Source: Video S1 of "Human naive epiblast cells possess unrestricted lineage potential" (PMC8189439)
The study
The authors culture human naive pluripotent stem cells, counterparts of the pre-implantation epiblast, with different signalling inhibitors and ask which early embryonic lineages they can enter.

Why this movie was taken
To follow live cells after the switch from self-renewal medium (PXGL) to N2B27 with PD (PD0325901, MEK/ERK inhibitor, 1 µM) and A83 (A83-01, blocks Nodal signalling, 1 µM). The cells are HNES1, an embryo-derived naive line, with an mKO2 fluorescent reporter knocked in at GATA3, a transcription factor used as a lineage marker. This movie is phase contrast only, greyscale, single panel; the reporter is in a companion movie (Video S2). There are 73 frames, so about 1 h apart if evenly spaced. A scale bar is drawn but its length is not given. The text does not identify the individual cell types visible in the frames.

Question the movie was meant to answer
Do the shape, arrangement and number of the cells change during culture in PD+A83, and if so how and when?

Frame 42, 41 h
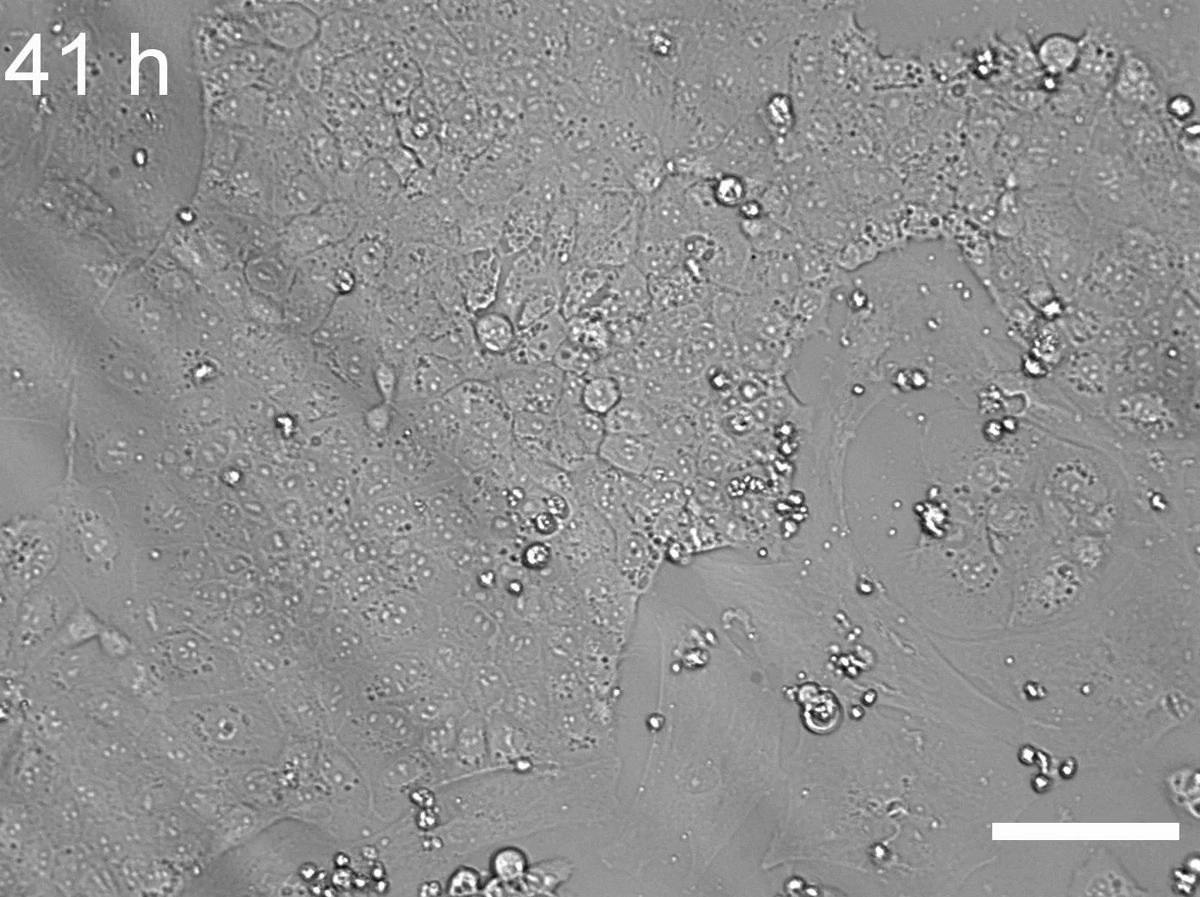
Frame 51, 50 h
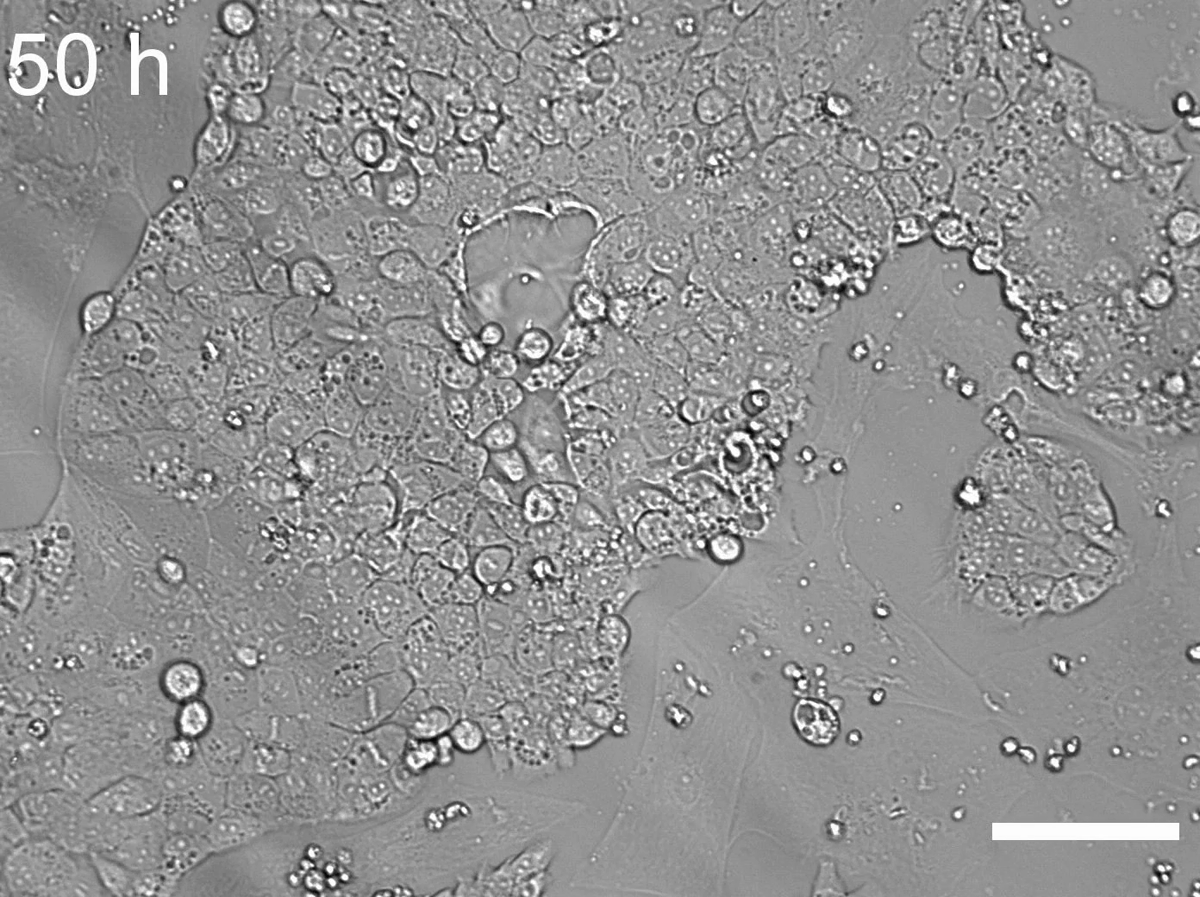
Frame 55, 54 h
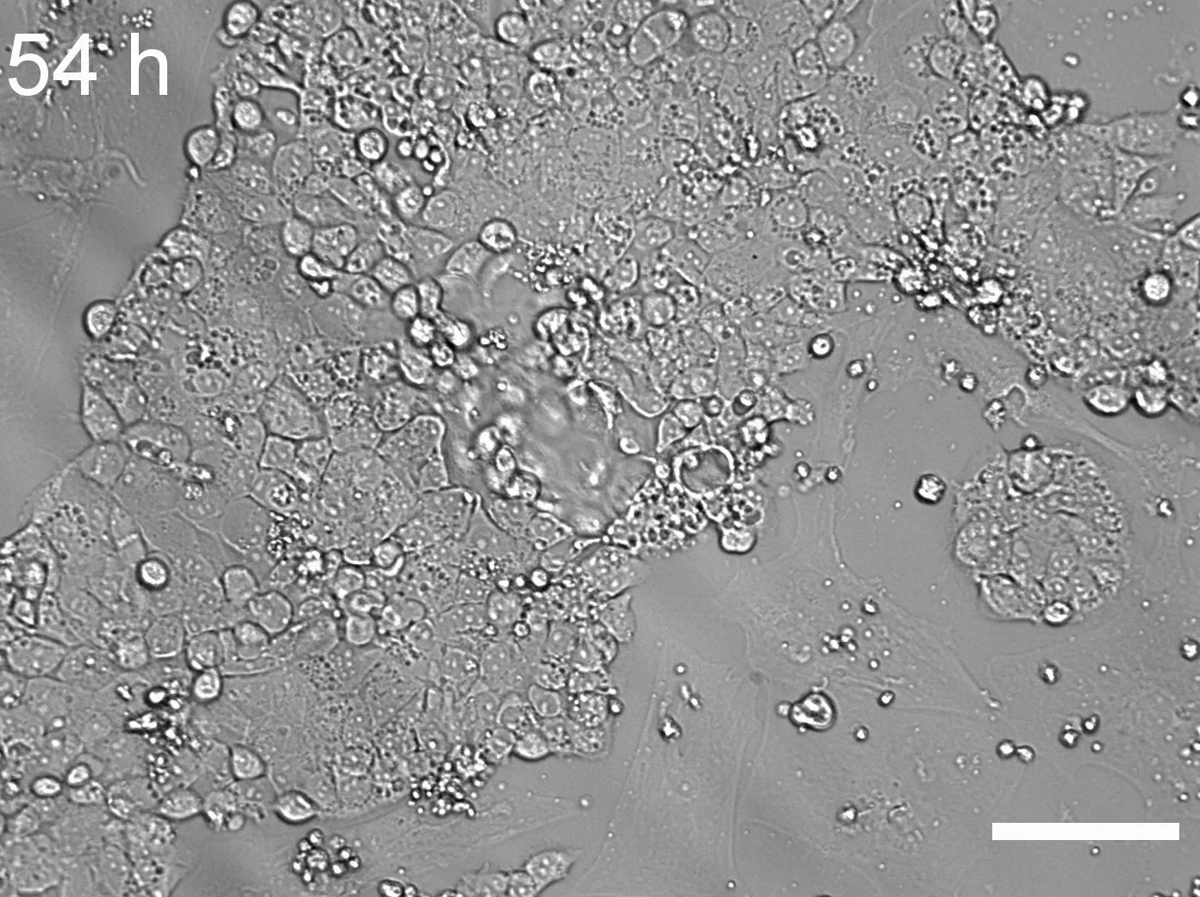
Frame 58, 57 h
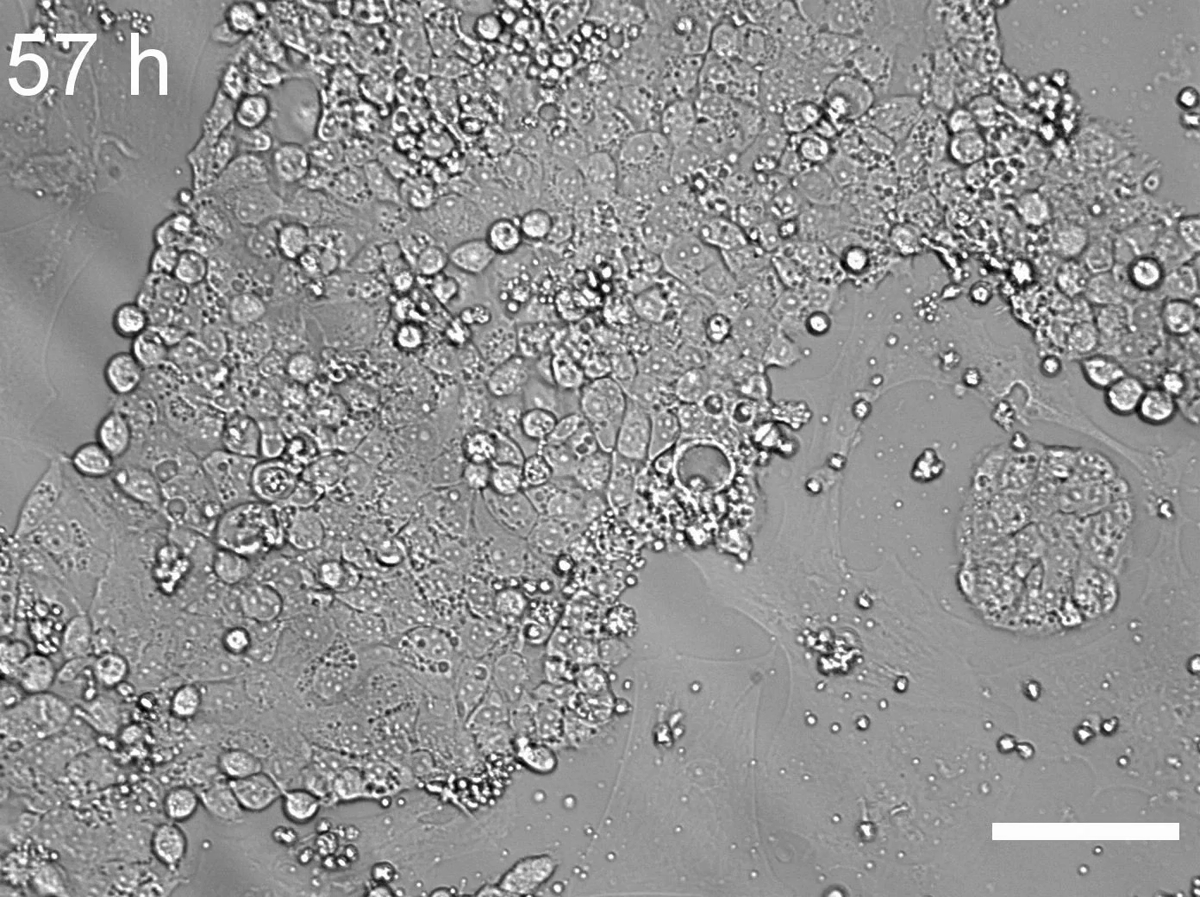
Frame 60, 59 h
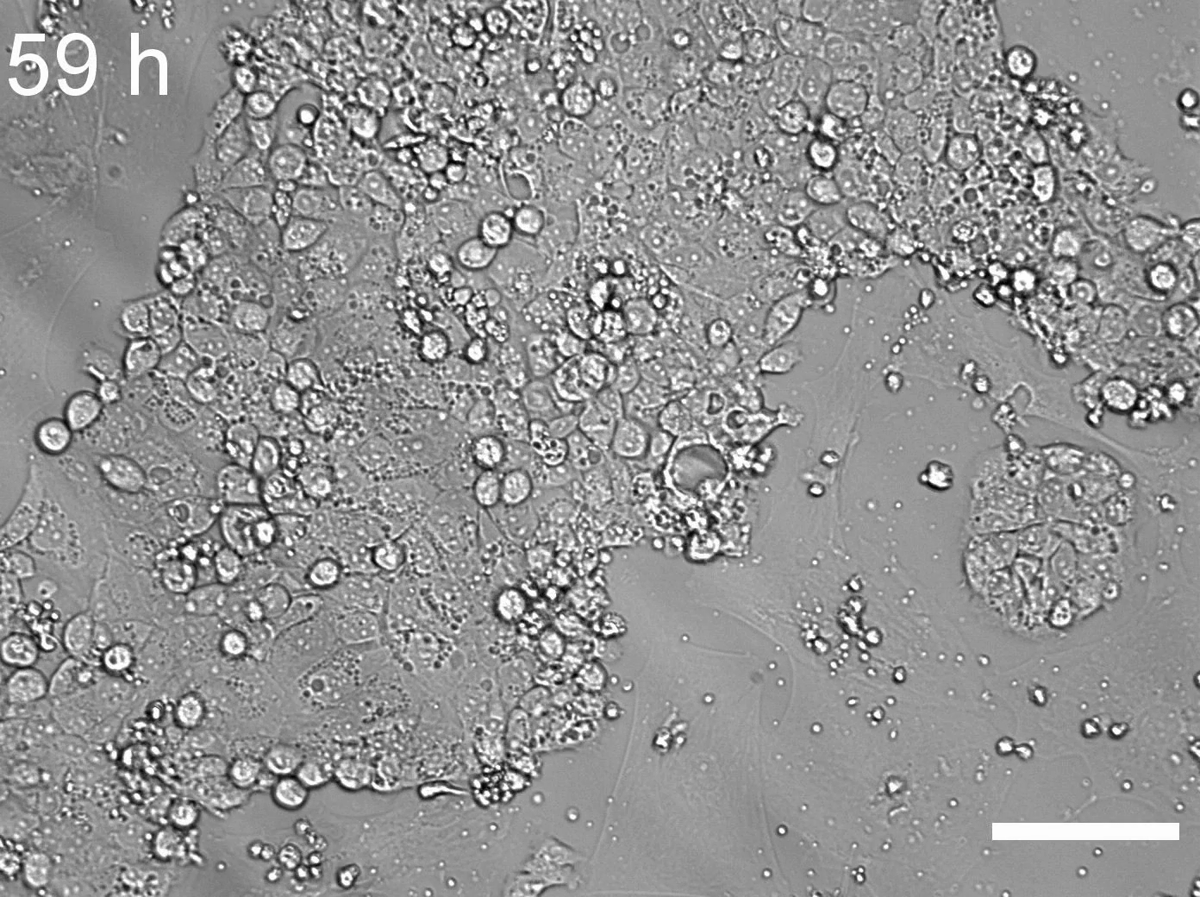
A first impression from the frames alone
The central 'hole' may become a short-lived fluid dome (hemicyst) that lifts the sheet and collapses within an hour. Frames: a smooth-rimmed opening grows from 43-45 h to 51 h. At 53-54 h blurred, out-of-focus bodies fill the area while the surrounding cells stay sharp. By 55 h in-focus cells largely occupy it. Established knowledge: fluid-transporting epithelia on impermeable plastic raise domes that collapse abruptly, and PD+A83 naive cells form GATA3-positive fluid cysts in suspension. Inference: the refill is too fast for proliferation, and local blur fits cells raised above the focal plane by trapped fluid. That would be a flat-culture counterpart of blastocoel pumping. A torn, contracted edge that peeled up and respread is the main alternative, and the first opening at 44-50 h may have been a true tear.

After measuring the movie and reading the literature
Cell sheet may briefly lift, then settle
In one patch of one human trophectoderm-like cell sheet the cells go out of focus for about three hours and the patch is sharp again an hour later, as trapped fluid lifting the sheet would cause, but nothing in the movie measures height or fluid.

No z-stack, fluid tracer, pump inhibitor or control-medium movie exists, so whether fluid lifts these cells is untested. What follows concerns one patch and one opening in one field.

The first reader's event is in the pixels. Two neighbouring openings form in the fused sheet. The upper starts as slits at 41-42 h and becomes a scalloped window by 46-51 h. The lower opens at about 47 h, its contents are strongly blurred at 52-54 h, and they are sharp at 55 h.

The lower patch does leave and regain focus. At 54 h it is more blurred than all nine other sheet windows (coarse/fine ratio 1.60 against at most 1.22), and at 55 h it is ordinary again (0.96). Of 50 spots traced back from the settled frame, 27 were clearly wider in both preceding frames, against 37 of 291 in control areas. These numbers have limits. Traces merge, so the spots are not 50 cells; only 7 of 50 stay narrow an hour later; and at 53 h one control window was blurrier than the patch. One nucleolus-like spot was followed individually: sigma 2.1-2.3 px, then 3.1-3.9, then 2.2-2.3, within about 20 px, before its trace jumped and widened at 57 h. That the same cells returned is therefore inferred.

Around the patch the sheet moves only about 1 px inward as focus returns, though coverage is sparse and it moved 3.5 px inward two hours before. A basal fluid pocket that empties fits best, at about 55%. A peeled edge that re-lays is the main rival, and the free-looking edges at 53-54 h support it. Close by, a clear circle with an mKO2-bright rim grows and later vanishes between frames, but its loss coincides with a registration jump.

The two openings should not be read as one dome. Inside the upper one mKO2 is 2-4 counts above bare substrate, while sheet boxes are about 15-25 above. That favours a gap, but a very thin roof is not excluded.

Most of the biology is in print. The source shows adherent cysts at days 4-5 in this medium, and its stills of this movie skip 51-55 h. A later study describes flat-culture basolateral lumens merging into cysts from day 2 of DMSO induction, with cysts also under PD+A83. What remains is a possible rapid emptying, seen once and not repeated in an independent movie.

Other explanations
1. Contractile tear whose edge peels up and re-lays: about 30%. For: retraction strands at frames 42-45, rounded cells on the lower rim and free edges, inward motion of 3.5 px at 53-54, low mKO2 in the upper opening. Against, lower patch only: little net motion at 55-56, and the one followed spot stays nearly in place. It is the leading reading for the upper opening.
2. Tear and pocket joined, the tear venting the pocket: compatible, included in the figures above.
3. Loose or dying cells drifting over a hole and landing, or a second cell layer passing overhead: about 12%. For: round bright cells and debris, and merging traces that do not prove identity. Against: flat nucleated cells are visible while blurred.
4. Focus drift, stage motion or encoding: about 3%. Against: control spot widths do not rise with the patch. For: at frame 54 one other window is also blurred.
5. Refilling by division or migration alone in one hour: very unlikely given the motion measured, but that measurement covers only 10-12 of 48 patches.

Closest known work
Nearest: PMC13287814 (opened). Flat trophectoderm differentiation of naive cells including HNES1; cysts with PD+A83, more with DMSO. From day 2 of DMSO induction, blebs at cell borders merge into basolateral gulfs, cells delaminate and fluid cysts form, needing V-ATPase. Same process and similar timing. Left as new here: a pocket emptying within an hour in PD+A83, which the passages I read do not describe; I did not read the whole paper or see its videos.
PMC8189439 (source, opened): same cells and medium, stable adherent cysts at days 4-5; no dynamics.
PMC10690596 (opened): domes from apicobasal transport peeling a layer off its substrate; under blebbistatin they often contract within a few hours. Another cell type.
PMC8791832 (opened): human blastoids cavitate by apparent merging of cavities; 3D.
PMC6334947 (listing only): collapse and re-expansion of human blastocysts; intact embryos.
PMC8567437 (opened): naive trophectoderm protocol; search for cyst and fluid words found only colony-shape text.

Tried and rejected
Whole-frame blur scan: many hits on feeder-like cells and debris, not specific enough to count events, although the central patch was the largest at frames 53-55 (22,969, 37,632, 32,903 px). First many-spot run returned no output; a simpler version ran, and its traces merge, so its 27 of 50 is descriptive, without a p-value. Ring fit failed at frames 55, 58 and from 61 on; later sizes are by eye. mKO2 cannot prove a gap: a thin roof may be too dim, and halo in an enclosed hole was not modelled. Radial tracking of upper-opening growth was too sparse (n = 4-16) to separate recoil from lifting.

